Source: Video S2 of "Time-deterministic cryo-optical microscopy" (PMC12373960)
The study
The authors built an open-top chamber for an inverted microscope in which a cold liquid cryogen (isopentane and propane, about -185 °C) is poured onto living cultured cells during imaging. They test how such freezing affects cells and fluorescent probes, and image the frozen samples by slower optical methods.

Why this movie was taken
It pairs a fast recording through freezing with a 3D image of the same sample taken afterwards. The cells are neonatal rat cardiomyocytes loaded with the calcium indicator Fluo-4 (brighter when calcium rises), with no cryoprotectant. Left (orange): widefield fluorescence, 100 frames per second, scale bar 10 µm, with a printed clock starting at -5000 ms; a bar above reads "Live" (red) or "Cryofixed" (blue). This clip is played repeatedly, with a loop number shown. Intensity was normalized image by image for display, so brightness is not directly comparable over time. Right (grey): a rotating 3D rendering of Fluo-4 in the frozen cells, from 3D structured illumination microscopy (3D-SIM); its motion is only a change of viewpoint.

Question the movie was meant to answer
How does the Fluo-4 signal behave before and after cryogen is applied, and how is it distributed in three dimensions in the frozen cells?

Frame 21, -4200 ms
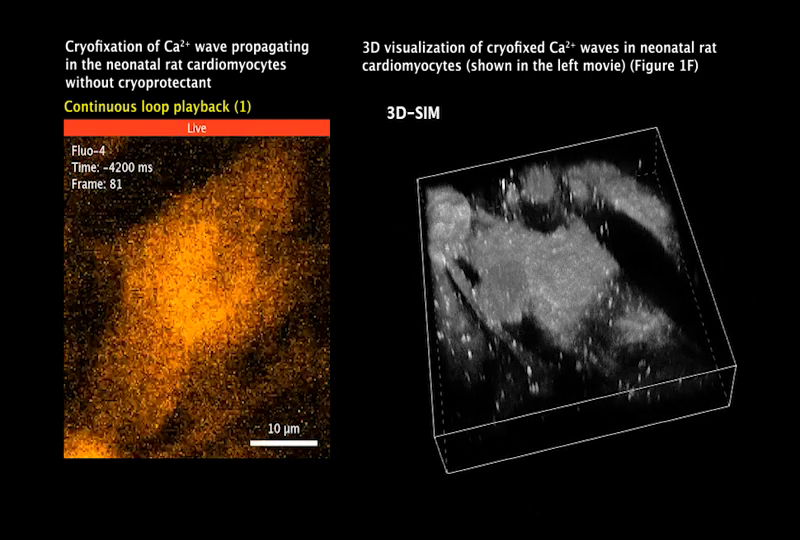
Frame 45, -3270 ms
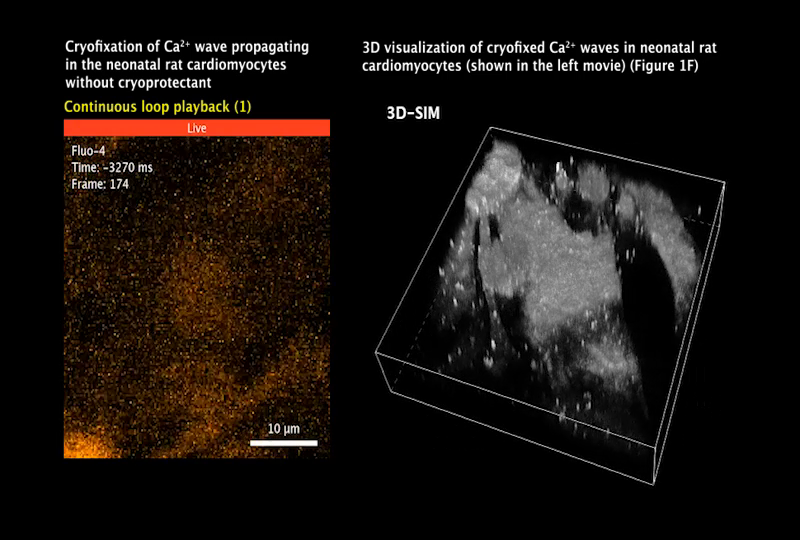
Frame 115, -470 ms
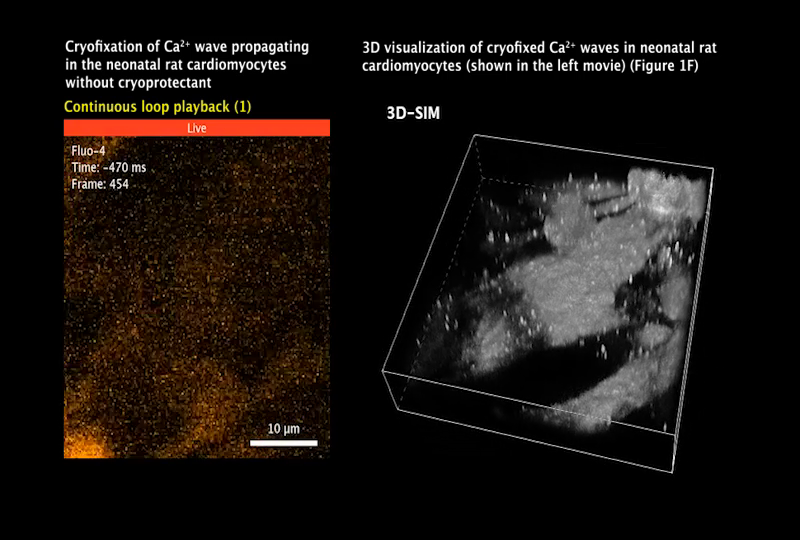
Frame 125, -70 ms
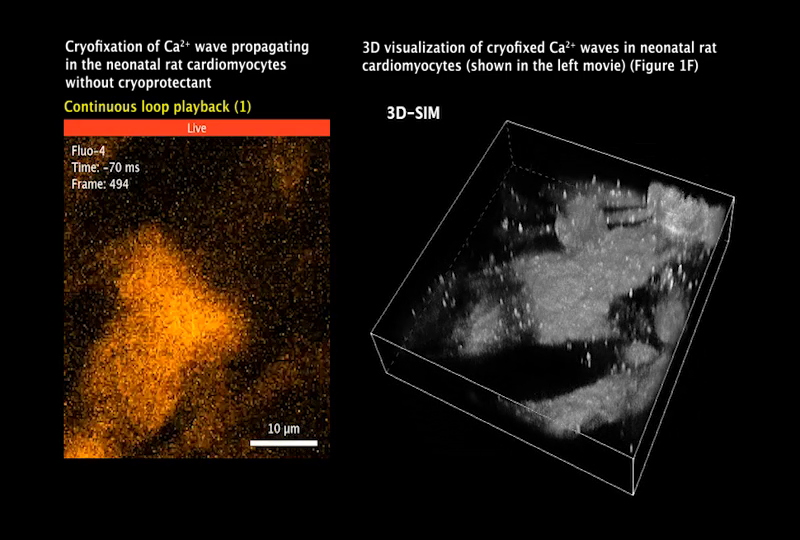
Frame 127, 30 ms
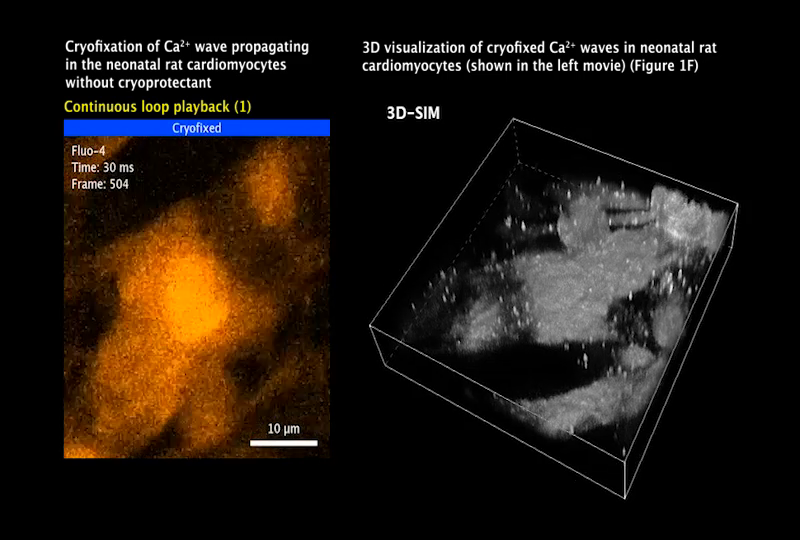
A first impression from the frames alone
The corner side may be a roughly 1 s oscillator in which full and abortive waves alternate. The notes treat the weak rises as leftovers between waves. Listing all corner-side starts in order gives: full wave about -4730 ms, weak rise -3770, full wave about -2770, weak rise -1530, full wave about -450. The gaps are about 0.96, 1.0, 1.24 and 1.08 s. Both weak rises spread only about 14-15 µm and die, and both full waves that follow cross the cell. That pattern is what a single pacing site would give if every second release fails to propagate (2:1 block or calcium alternans from incomplete store refilling or ryanodine receptor recovery). The 2.0-2.3 s interval would then be set by propagation failure, not by the site's own period. Event times come from the frames and notes; the alternation is inference from only five events, and the weak rises could lie in an overlapping cell.

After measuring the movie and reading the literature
Failed calcium bursts start elsewhere than full waves
In one heart cell filmed for five seconds before freezing, three full calcium waves alternated with two that died within about 12 micrometres, but both failed ones started about 6 micrometres from where the full waves enter and spread the opposite way, so one slow pacemaker with skipped beats does not fit.

The tests that the proposed pacemaker needs come first. A longer recording and a measurement of stored calcium cannot be made from this movie. A shared starting point can be checked, and it came out against the claim.

In one heart cell, five calcium releases occur at the end beside a bright body during the five seconds before freezing. Three become waves that cross the cell and two die, in strict alternation. Gaps are 0.94 to 1.33 s. At 2 µm along the edge the weak events reach roughly two thirds of full size; by 12 µm they are lost in noise. Live brightness is comparable between frames. This part is seen, in 5 of 5 events.

Inside that strip, however, the weak events do not start where the full ones do. Full waves first appear next to the bright body and spread up the edge. Both weak events first appear 5-7 µm further up and spread back toward the body, at 12-15 ms per µm. The starting points hold in 9 of 9 analysis settings, and the direction in 5 of 5 events. The third full wave is less clearly ordered and follows a separate spot 15 µm away. A single site whose every second release is blocked is therefore unlikely. Several release sites, or an overlapping cell, fit better.

Why the weak events die is untested. Incomplete recovery after a full wave is possible: they came 0.94 and 1.33 s after one, the full waves 1.97 and 2.33 s after. But the gap since the previous release predicts nothing.

The bright body pulses seven times, about every 0.75 s, in its core, while other choices of region give six to nine. Full waves coincide with its first, fourth and seventh pulses. Whether it leads them is not shown: depending on the measure the wave starts 70 ms after to 30 ms before the pulse, and the body's light spills into the strip.

Video S1 is the only other movie that can test the pattern. It has one abortive release, also starting away from its full waves, and then a similar gap with none. Alternation is thus counted in one cell only, and three full and two weak events in random order would alternate one time in ten.

The paper uses this sample to show an arrested wave in 3D; the passages and figures opened give no time course. The nearest paper opened describes spontaneous release from several sites with a refractory wait; alternation in paced cells is established. What remains is a small example of a known kind: local releases that fail, from a different site than the waves that succeed.

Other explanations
1. One pacing site, every second release blocked (about 8%): needs weak and full events to share a start site; they do not. Needs a longer record; cannot be run.
2. Corner mass as a separate pacing neighbour (about 20%, can coexist with the best explanation): full waves begin with its 1st, 4th and 7th pulses. 3 of 3 full and 0 of 2 weak events coincide. Against: earliest full-wave rises fall from 70 ms after to 30 ms before the pulse's steepest rise (a check against), so leading is not shown; shared light biases them together; pulse count 6-9 outside the core; the 4% phase test was post hoc and used the later o1 onsets.
3. Weak events in an overlapping cell (about 25%): the different origin and direction favour this; the overlapping strip footprint (correlation with early full waves 0.50-0.83) does not exclude it. The 3D view cannot assign the signal.
4. Chance order among independent local releases: cannot be excluded; random order of 3 full and 2 weak alternates 1 time in 10.
5. Contraction moving the mass across the frame edge could create part of the pulses; not tested.
6. Display or compression artefact (under 3%): a check.
Rivals overlap and do not sum to 100.

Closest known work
Nearest opened: PMC3656860 (passages), a theory of spontaneous release timing in cardiac myocytes: many possible nucleation sites per cell and an effective refractory period followed by random firing. Same: several sites, release after a wait. Differs: it assumes a spark at a site nearly always becomes a wave; here 2 of 5 did not.
PMC9855423 (passages): paced atrial myocytes, large/small alternation with release refractoriness. Differs: paced, whole-beat.
PMC6062622 (passages): rat trabeculae, refractory interval and synchronization of waves between neighbours. Differs: drug-treated tissue.
PMC3429053 (passages): atrial model where refractory time governs re-firing. Theory only.
Not opened (abstracts only): PMC3563653, PMC9067505, PMC13754233, PMC7058634.
Left as new: only this specific example, in one neonatal cell, of weak and full releases having different origins and opposite spread. The searches do not show that it is absent from print.

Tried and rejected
- My first reading, that weak and full events share a start strip and so plausibly a site: overturned by start-point and direction tests.
- That full waves follow corner pulses by 30-100 ms: depends on where onset is read; earliest rises straddle the pulse (+70, 0, -30 ms).
- Gap since previous event as predictor: fails.
- Corner count of exactly seven in every region: holds in the core only.
- Per-frame normalization, flicker: rejected. Loop agreement is weak evidence because loops share one source clip.
- Component separation of the corner gave mixed parts; regression may over-subtract during weak events.
- Blue-channel digit reading failed; clock rebuilt from frame order.
- Not runnable: longer record, store load, unsaturated raw data.

